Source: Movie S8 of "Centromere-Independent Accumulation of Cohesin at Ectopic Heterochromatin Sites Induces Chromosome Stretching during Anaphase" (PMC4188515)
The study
The authors use Drosophila melanogaster strains with rearranged chromosomes, some with large blocks of pericentric heterochromatin moved away from the centromere, and ask how the position of heterochromatin relates to cohesin and to chromosome behaviour in mitosis.

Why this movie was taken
It films a dividing neuroblast in a third-instar larval brain, dissected and slightly squashed under a coverslip, from the strain carrying In(3LR)264. This inversion has euchromatic breakpoints and makes an unusually long chromosome without significant displaced heterochromatin, so it serves as a comparison for long chromosomes that do carry it. DNA is labelled with the histone H2AvD-mRFP1, shown here in cyan; other nuclei of the brain are also in view. Single panel. The related figure was made by wide-field imaging with a 100× objective and deconvolution. The printed clock (h:min:s) runs from 0 to 18 min over 55 frames, so about 20 s apart. No scale bar is visible.

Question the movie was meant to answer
How do the chromosomes look and move, and what happens to chromatid length, as a neuroblast carrying this inversion divides?

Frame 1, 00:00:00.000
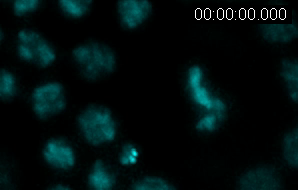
The dividing cell is a larval neuroblast, a neural stem cell that normally divides asymmetrically into another neuroblast and a smaller ganglion mother cell. In mitosis it condenses its replicated chromosomes, and cohesin holds sister chromatids together while spindle microtubules attach to their kinetochores and align them. Once all are attached, the checkpoint is satisfied, separase cleaves cohesin and the sisters move to opposite poles, arms trailing behind the centromeres. A longer arm trails further and must clear the midzone before cytokinesis. Here In(3LR)264 provides a long chromosome without much displaced heterochromatin, so the experiment can test whether length alone makes chromatids lag or stretch, or whether misplaced heterochromatin, and perhaps the cohesin it retains, is needed.

The neuroblast is now in late prometaphase or metaphase: H2AvD-mRFP1 marks one compact, elongated chromatin mass, probably a plate seen edge-on, with no separated sister sets. At one end the chromatin bends into a looser hook, plausibly long arms lying off the plate, though individual chromosomes cannot be identified. The surrounding rounded nuclei, with diffuse, mottled chromatin, are in interphase. One small nucleus contains intensely bright clumps; it may be dying, but a single frame cannot establish that.

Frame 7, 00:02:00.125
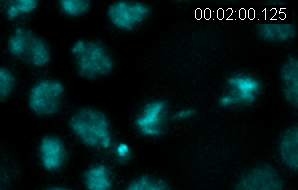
The neuroblast has entered anaphase, so the opening plate was late metaphase. Between about 0:40 and 1:00 the compact plate broadens, and by 1:20 two sister sets lie apart; the abrupt, collective split fits checkpoint release and separase cleaving cohesin, neither of which is labelled. The gap between set centres then more than doubles in 40 s, probably through kinetochore-fibre shortening plus spindle elongation. Both sets have arms trailing toward the midzone, as expected when centromeres lead.

The last contact between the sister sets appears to be one thin thread. At 1:40 a faint H2AvD-positive rod lies in the midzone, and a still fainter line continues from it to an arm of the farther set; the space toward the nearer set is too close to that set's glow to judge. By 2:00 the midzone beside the farther set is empty and the rod has moved off with the nearer set, joined to it by a neck fainter than the rod. The simplest reading is two long sister arms, plausibly of the inversion chromosome, parting end to end between 1:40 and 2:00, perhaps as residual cohesion or DNA entanglement resolves. The faint neck leaves room for brief, mild stretching, and a fragment or lagging chromatid remains possible.

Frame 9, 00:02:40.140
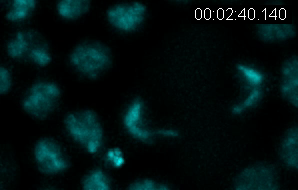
The neuroblast is in late anaphase, and its sister sets are still moving apart, but more slowly: the gap widens by about a quarter in 40 s, more in the first 20 s than in the second. Each set opens into a V with its apex poleward, as expected when kinetochores lead and arms drag behind.

The midzone rod now joins the nearer set as a thin tail, which favours a trailing long arm, probably of the inversion chromosome, over a detached fragment. The link is still fainter than the rod at 2:20 and evens out by 2:40, so any local thinning of the arm is brief. Its tip follows that set poleward and stays roughly the same distance behind it, so the arm is being towed without clear progressive stretching. The opposite set's longest visible arm looks shorter; tilt or depth could explain this, so unequal sister lengths cannot be inferred. No bridge spans the midzone.

In the small bright nucleus, several compact chromatin balls are resolved, strengthening the case for apoptosis, although a focus shift could have revealed them.

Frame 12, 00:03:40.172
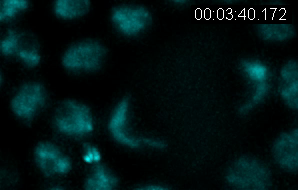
The neuroblast is finishing anaphase: over this minute the gap between its sister sets grows a little under a fifth, against about a quarter in the previous 40 s. Most of the gain comes from the set carrying the long arm. Interphase nuclei behind that set shift outward too, while those beyond the opposite pole barely move. The cell is therefore probably lengthening and pushing neighbours aside. Spindle elongation could drive this, but in neuroblasts with long trailing chromatids cortical myosin also lengthens the daughter cells and helps clear the arms from the cleavage site (PMC5569077); neither is labelled here, and local tissue movement in the squash could contribute.

The long arm is continuous with its set, so a detached fragment is now unlikely. Its tip keeps following the set at a nearly constant distance, with no clear stretching or recoil, consistent with sisters that have already come apart. The opposite set gathers into a compact cluster with one fading arm, which may be tilting out of focus.

The bright nucleus keeps its separate chromatin balls as they rearrange and it drifts, further favouring an apoptotic body.

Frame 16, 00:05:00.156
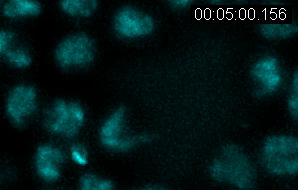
The neuroblast is passing from late anaphase into early telophase: its sister sets are gathering into compact clusters while still drifting apart. Their separation grows only about 13% in 80 s, a slower rate than before. The nucleus beyond the pole opposite the long-arm set now shifts outward too, supporting elongation pushing neighbours at both ends. Two nuclei flanking that half of the cell move inward, perhaps because the cell is narrowing there, but no membrane or furrow marker shows it.

The opposite set draws its last visible arm into a rounded mass between about 4:00 and 5:00. The other set stays V-shaped but thickens and its chromatids blur together, probably as they cluster and begin to decondense. Its long arm fades yet keeps nearly the same length behind the pole, so it shows neither stretching nor recoil; focus may contribute to the fading.

The small bright nucleus alternates between separate balls and a rim-like band, suggesting a tumbling apoptotic body.

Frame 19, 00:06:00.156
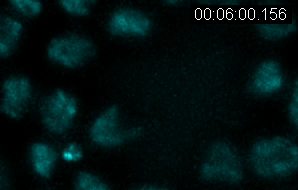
The neuroblast is moving through telophase: poleward movement is nearly over, and its sister sets are reshaping into nuclei. Their separation grows only about 2–3% in this minute, nearly all from the long-arm set, but several neighbouring nuclei drift the same way, so tissue movement may account for part of it.

In the long-arm set, the notch of the V fills in and individual chromatids are no longer distinguishable. The opposite set becomes rounder and more even. Both changes fit chromatids clustering and beginning to decondense, probably as nuclei reseal. In other fly neuroblasts a lamina-supported envelope persists through mitosis and is resealed around the two chromatin sets (PMC8491657); no envelope marker shows it here.

The long arm still projects toward the midzone but is barely visible. It appears about a tenth shorter from pole to tip, perhaps because it is being drawn into the forming nucleus. Focus, or the lower overall brightness at 6:00 that interphase nuclei share, could also hide its end. It shows no stretching or bridge, and whether it will be fully incorporated is not yet clear.

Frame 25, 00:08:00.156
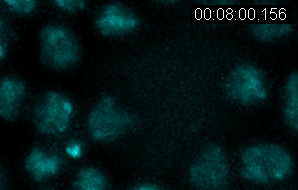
The neuroblast is in late telophase: its sister sets are becoming daughter nuclei, and poleward movement has reversed. Their separation falls by about 12% in 2 min, mainly because the set opposite the long arm moves steadily inward. Many neighbours drift the same way, but less far, so tissue movement explains only part of this. Spindle disassembly and relaxation of the elongated daughters, letting nuclei recentre, would probably account for the rest.

Both nuclei broaden, and their H2AvD signal becomes more diffuse, as expected when chromatin decondenses and nuclei swell. In the long-arm nucleus, the space between the arm and the rest fills in. The arm is still distinct around 7:20, but by 8:00 it is a short, blunt point. This supports incorporation into the nucleus over loss of focus alone. No bridge or detached piece remains visible, so this long chromosome appears to clear the midzone without obvious chromatid stretching.

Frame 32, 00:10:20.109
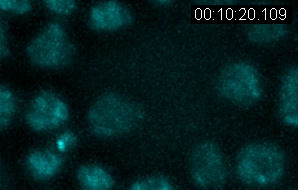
The neuroblast's daughters are now re-forming interphase-like nuclei, and the long-arm chromatin is blending into its nucleus. That nucleus changes from a pointed to an egg-shaped outline, lengthening toward the midzone while its poleward edge stays nearly fixed. The surrounding chromatin therefore seems to fill out around the arm as it decondenses, rather than the arm simply pulling back. No bridge or left-behind fragment is visible.

The daughters' centres come about 10% closer. The opposite nucleus moves roughly with its drifting neighbours, whereas the long-arm nucleus stays put as adjacent nuclei move outward, so swelling and recentring there probably explain most of the approach. It is now the larger and dimmer daughter; it may be the renewed neuroblast, but no fate marker shows this.

The opposite nucleus keeps a denser patch on its poleward side, probably clustered pericentric heterochromatin where centromeres led anaphase.

The probable apoptotic body keeps tumbling, its balls appearing in a ring, a row or at one edge.

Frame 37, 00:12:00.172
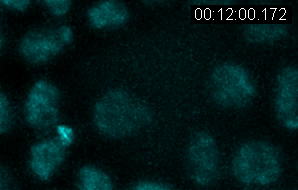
The two daughter nuclei are recentring in their new cells, and now both take part: their centres come about 12% closer in 100 s, in small steady steps. The long-arm nucleus, whose poleward edge was fixed earlier, now moves toward the midzone as a whole while neighbours behind it do not follow, so swelling alone cannot explain the approach. The opposite nucleus moves inward further than the nuclei beyond it. Microtubules rearranging after spindle disassembly, or cells rounding up after cytokinesis, could probably drive this, but neither is labelled.

The long-arm nucleus broadens, with only a blunt taper where the arm projected, which fits nearly complete incorporation and decondensation. From about 11:40 it is no longer evenly labelled: a slightly denser H2AvD rim lies along its poleward side. The opposite nucleus keeps its denser poleward patch at about the same contrast. Both positions are where centromeres led anaphase, so clustered pericentric heterochromatin is a likely source.

Interphase nuclei near the probable apoptotic body change outline, and one farther away gains a side lobe. Cytoskeletal forces could deform them, or an overlapping nucleus could enter focus. The body itself keeps tumbling, its balls alternately stacked in a bar or spread apart.

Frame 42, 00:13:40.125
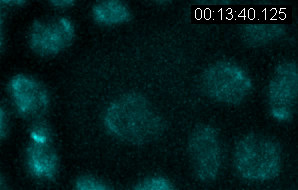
The long-arm daughter nucleus is still recentring and now does most of the work: the daughters' centres come about 11% closer in 100 s. This nucleus moves toward the former midzone while the interphase nucleus behind it moves the opposite way. A faint H2AvD haze, probably cytoplasmic histone or out-of-focus light, now fills the space opening behind it, so the nucleus seems to be leaving the pole of a large, rounding cell rather than drifting with the tissue. The opposite nucleus moves inward only about as far as its outer neighbour, so its share may be tissue movement.

The long-arm nucleus has a denser H2AvD rim, now clearer, confined to its poleward side. Chromatin against a re-formed envelope could give a rim, but its one-sidedness favours clustered pericentric heterochromatin. Only a slight taper marks the former arm. The opposite nucleus rounds up and keeps its dense patch.

The probable apoptotic body slides outward between two interphase nuclei, perhaps pushed by shifting cells or carried by a glial cell that has engulfed it. The lobed nucleus rounds up as its side lobe merges into its outline, favouring reversible deformation over an overlapping nucleus.

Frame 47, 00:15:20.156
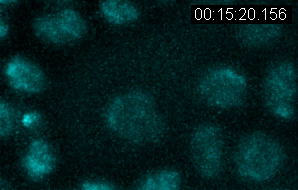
The daughters' recentring is slowing: their centres come only about 7–9% closer in 100 s. The long-arm nucleus stays put until about 15:00, so it may have reached a balanced position in its cell. Most of the approach comes from the opposite nucleus; its outer neighbour also moves inward, so part of this may be tissue drift.

The long-arm nucleus is now broad and rounded with at most a trace of taper, so the long chromosome appears fully incorporated. It keeps its denser H2AvD rim near the pole. The opposite nucleus keeps its dense band too, which supports stable clustered heterochromatin, but the band shifts steadily from the pole toward one flank, as expected if that nucleus is slowly rotating in its cell.

Interphase nuclei behind the long-arm daughter spread apart, and others flanking it shift toward its sister, while it stays put: its neighbours are moving around a largely independent cell. One nucleus loses an edge notch and becomes a smooth oval, again suggesting reversible deformation. The probable apoptotic body keeps reshuffling its balls as it moves clear of the nucleus it had abutted.

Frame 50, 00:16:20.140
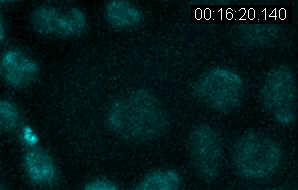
The daughters are still settling: their centres come roughly 6% closer in 1 min, with both nuclei contributing similar small amounts. The long-arm nucleus takes its small step by about 15:40 and then pauses. The opposite nucleus shifts inward slightly further than its outer neighbour, so recentring in its own cell may add to tissue drift. The long-arm nucleus stays broad and free of any clear projection, with its denser poleward rim still present. Its sister's dense band stays visible and by 16:20 spreads into an arc along the nucleus's flank, which fits continued rotation of the nucleus better than loss of condensed chromatin.

The probable apoptotic body moves quickly back to the interphase nucleus it had abutted before and meets it around 16:00. That nucleus shifts away and becomes more tapered, then both move slightly back together by 16:20, as if one moving cell or process carries or presses on both. The nucleus at the edge moves in as the one above moves off, and two nearby nuclei become indented, again suggesting local mechanical deformation. Neither cell boundaries nor glia are marked, so the source of force remains unknown.

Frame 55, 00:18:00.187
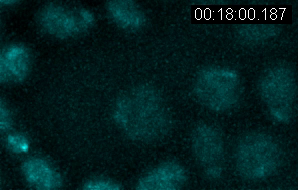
Both daughters now look like interphase nuclei that keep dense chromatin clusters left over from anaphase. The long-arm nucleus retains its denser H2AvD patch on the poleward side. The sister's dense band also persists, but now lies on the nucleus's flank, some 40–50° from the pole, so this nucleus has probably rotated since telophase. Both are probably clustered pericentric heterochromatin; the poleward patch is what a Rabl-like arrangement would give, though no centromere marker confirms it.

The daughters' centres come about 8% closer, mainly because the long-arm nucleus steps inward around 17:20; its earlier pause was not a final resting position. A faint H2AvD haze, probably cytoplasm, surrounds the long-arm nucleus far more widely than its sister, as if it occupied the larger cell. No arm, bridge or fragment reappears. In this one cell the presumed inversion chromosome therefore segregated and was incorporated without obvious sustained stretching, which fits length alone being insufficient to cause it, although the chromosome was never directly identified.

The probable apoptotic body separates from the nucleus it met. Its dense chromatin forms a cap on a dimmer body and changes sides, consistent with continued tumbling.

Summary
A neuroblast holds its replicated sister chromatids together with cohesin until every kinetochore is attached. It then cleaves cohesin, and the spindle pulls the sisters apart with their arms trailing. Here H2AvD-mRFP1 shows a compact metaphase plate at 0:00 that splits into two sister sets by 1:20. A faint chromatin thread in the midzone at 1:40 still reaches one set; by 2:00 it has parted and become the tip of a long arm trailing behind the other set. The sets separate quickly until about 2:40, then more slowly to about 6:00, while neighbouring nuclei shift outward, probably pushed by the elongating cell. The arm stays at a nearly constant length from about 2:20 to 4:00 and shortens slightly afterwards. From 5:00 to 8:00 both sets round up and their chromatin becomes diffuse, as expected of decondensation and nuclear re-formation; by 8:00 the arm is only a blunt point. From 6:00 to 18:00 the daughter nuclei move back toward each other, probably recentring in their cells. They end interphase-like, each with a dense chromatin cluster that first lies poleward; in one nucleus the cluster later swings toward the flank. Spindle, cohesin, envelope and cell membranes are unlabelled, so their roles are inferred.

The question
The movie answers partly. The chromosomes separate collectively and one long arm trails (1:40–5:00), clearly joined to its set by 2:40. At 1:40 the sisters' last contact is a thin thread, and until 2:20 the arm has a faint neck, so brief, mild stretching is possible. After that, chromatid length shows no progressive stretching or marked recoil, and no bridge spans the midzone. The apparent shortening from about 5:00 to 8:00 fits incorporation into the nucleus, although focus and brightness fluctuation contribute. In the study's C(2)EN movie, by contrast, separate chromatin beads stay strung between the sets for more than 2 min, while in its wild-type movie the sets are compact, without a visible long arm, within about a minute of splitting. This agrees with length alone being insufficient to cause sustained stretching. However, the inversion chromosome was never identified, metaphase length could not be measured for comparison, the sister's equivalent arm was not followed, and each movie shows one cell without a scale bar.

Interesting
1. The daughter nuclei become unequal: by 18:00 the long-arm nucleus covers about one and a half times its sister's area and is dimmer, with similar total H2AvD signal. A faint haze, probably cytoplasm, suggests that it also sits in the larger cell. It may belong to the renewed neuroblast: in other larval neuroblasts the stem-cell nucleus grows larger and its histone signal weaker than its sister's (PMC8491657). Confidence is high for the size difference, moderate for identity. Test with Miranda or Deadpan labelling and 3D nuclear volumes.

2. Both nuclei keep a dense chromatin cluster, from about 8:40 in the sister and more faintly from about 11:40 in the long-arm nucleus. It starts poleward, which could be a Rabl-like arrangement of clustered pericentric heterochromatin carried over from anaphase, but the sister's cluster ends some 40–50° off the pole, suggesting that this nucleus rotates. Confidence is moderate. Test with centromere (CID) and HP1 markers, following the patches into the next mitosis.

3. A small body with intensely bright chromatin balls tumbles throughout, slides between interphase nuclei, leaves one, returns to it and separates again. It may be an apoptotic corpse moved inside an engulfing glial cell. Confidence is moderate for apoptosis, low for engulfment; the squash could cause some movement. Test with a caspase reporter, glial membrane and lysosome markers, and Draper loss.

